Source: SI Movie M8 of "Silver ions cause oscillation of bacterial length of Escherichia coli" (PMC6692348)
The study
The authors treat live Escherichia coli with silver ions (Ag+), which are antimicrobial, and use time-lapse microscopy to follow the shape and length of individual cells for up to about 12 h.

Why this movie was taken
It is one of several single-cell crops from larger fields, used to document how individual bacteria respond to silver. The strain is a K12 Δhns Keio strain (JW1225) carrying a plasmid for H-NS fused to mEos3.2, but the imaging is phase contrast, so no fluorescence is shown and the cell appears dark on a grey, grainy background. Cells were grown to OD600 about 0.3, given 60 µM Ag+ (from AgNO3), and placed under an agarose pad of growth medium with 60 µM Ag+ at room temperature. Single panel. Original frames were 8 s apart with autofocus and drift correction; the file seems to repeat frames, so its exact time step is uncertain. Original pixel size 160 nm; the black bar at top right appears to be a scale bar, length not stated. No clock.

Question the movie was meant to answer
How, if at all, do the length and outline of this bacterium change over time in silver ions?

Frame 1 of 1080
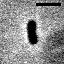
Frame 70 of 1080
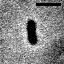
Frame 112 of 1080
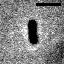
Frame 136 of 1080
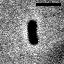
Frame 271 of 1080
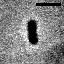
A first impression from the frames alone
A bacterium in silver holds its length for over 3 h, then shortens by about a fifth in a fast step, a slow phase and a plateau. Seen: the rod stays near its starting length through about frame 285, reads slightly longer at 308, is clearly shorter by 370, creeps shorter until roughly 745-800, then stays level to the end. It never regrows, and its width barely changes. Known: turgor stretches the E. coli wall, so turgor loss shortens a cell, and a sudden osmotic shock does this in seconds. Inference: the long lag, a step of about 20 min and hours of slow decline do not look like one osmotic event. They suggest at least two processes, such as failure of the permeability barrier followed by slow leakage, wall relaxation or cytoplasmic withdrawal. A loss near 20% may exceed what turgor loss alone provides. The earlier wider-field notes say most neighbours kept their length, so onset differs from cell to cell.

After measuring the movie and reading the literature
Silver-treated bacterium shrinks in two phases, as published
One bacterium kept in silver holds its length for over three hours, lengthens briefly, then shortens by 6 to 10% in roughly 25 minutes and by about 20% in all over the next eight hours; the source paper already plots this same cell, and why it shrinks was not tested.

The tests that would decide the mechanism, a membrane dye, a wall label and an osmotic shock, cannot be run on these movies. A test I could run, whether length falls before the optical halo, upheld that order in only 1 of 4 shrinking cells. I therefore withdraw it as a rule and leave the mechanism open.

What is seen is one bacterium. With 12 h over 1080 frames, each frame is 40 s. The rod keeps its length, 24.2 px, for about 190 min, lengthens abruptly by about 5% for some 25 min, and then contracts between frames 327 and 365. This takes it 6% below its starting length, or 10% below the brief maximum. It then loses about 3% per hour until roughly frame 745 and about 0.8% per hour later; the 'plateau' is only a deceleration. Net loss is 20%. Apparent width rises 10% while edges blur, so it cannot be called constant or truly wider.

This is not a display effect: three thresholds agree, and in the unclipped parent field a contrast-normalised edge gives -18%. Neighbours do not change at the moment of the step. Among 14 objects tracked there, 4 shorten by 8% or more at scattered times. A fast drop followed by slow decline is seen in 2 of these 4, M8 and c4; c10 and M9 shrink smoothly. A silver-free cell grows.

The bright halo halves in 3 of 4 shrinking cells and in none of 9 others. Against a simple leak, c4 drops 7.6% while its halo hardly changes, body paling is clear in only 2 of 4, and M8's halo starts falling with the lengthening, before shortening. Brief changes of length may include tilt, since length and halo move oppositely in 13 of 14 objects, and the published oscillators jump similarly.

The untested best guess is envelope failure: turgor falls during the step, then contents leave and the envelope relaxes. Published turgor-loss strain, 9.6%, resembles the step, and 37% after detergent lysis leaves room for the total. The first reader is right that 20% exceeds turgor loss in that benchmark, but one lesion with fast and slow consequences would look the same as two processes.

The result is published. Figure 2A plots this very cell with the lag, peak, arrowed step and slow fall, and the text reports step-wise shrinkage in about 55% of shrinkers. Only the halo measurements are left over, a minor lead from four cells in a compressed movie.

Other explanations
1. Cytoplasm withdraws inside an unchanged wall (plasmolysis): about 20%. For: phase contrast cannot separate wall from cytoplasm; edges blur. Against: no pale polar bay in averaged images, which are clipped and coarse.
2. Tilt or pole focus: about 10% for the step, about 50% for the 5% lengthening. For: length and halo are negatively correlated in 13 of 14 M1 objects in the first 140 frames (-0.05 to -0.73); the published oscillators (Fig 1) also jump abruptly by several percent both ways. This could also produce c4's step without optical loss. Against for M8: never recovers, permanent halo and contrast loss.
3. Slow wall or growth-machinery change, or the authors' damage-versus-growth model (Fig 4C): about 10%. Fits a stepwise shape by assuming length proportional to P-D; no mechanical test.
4. Threshold or display artefact: about 5%. Against: three thresholds and a contrast-normalised edge agree.
5. Global focus, lamp or drift: below 3%; neighbours unchanged at the step.

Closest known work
PMC6692348 (source; text and figures opened): same cell, same curve, same step, heterogeneity. Left over: the halo and body-contrast measurements only.
PMC8418109 (opened in passages): E. coli contracts 9.6% strain on turgor loss and 37.2% with detergent lysis; same size of effects, but imposed by sucrose and detergent, no silver.
PMC3869158 (opened in passages): E. coli may leak GFP yet stay phase dark; channel mutants, hypo-osmotic shock, seconds; no slow shortening in the passages read.
PMC11774018 (opened in passages): single-cell timing of killing by LL37; no step shortening in the passages read.
PMC11612287 (search abstract only): complement pores, swelling then death.

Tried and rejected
First claim that shortening precedes halo loss in c8 and c10: fitted onsets with block bootstrap uphold it in c10 only, 1 of 4, and M8 opposes it; withdrawn as a rule. Halo loss as a companion of every step: c4 opposes it. True late plateau: rejected. Real widening: undecidable. Single exponential: worse fit. Global focus and lamp: neighbours unchanged. Duplicate frames: none. Length measure recovers growth in M13. Could not be run: membrane dye, turgor or sucrose shock, wall label, unclipped raw data. Two scripts stopped on errors and were rerun.

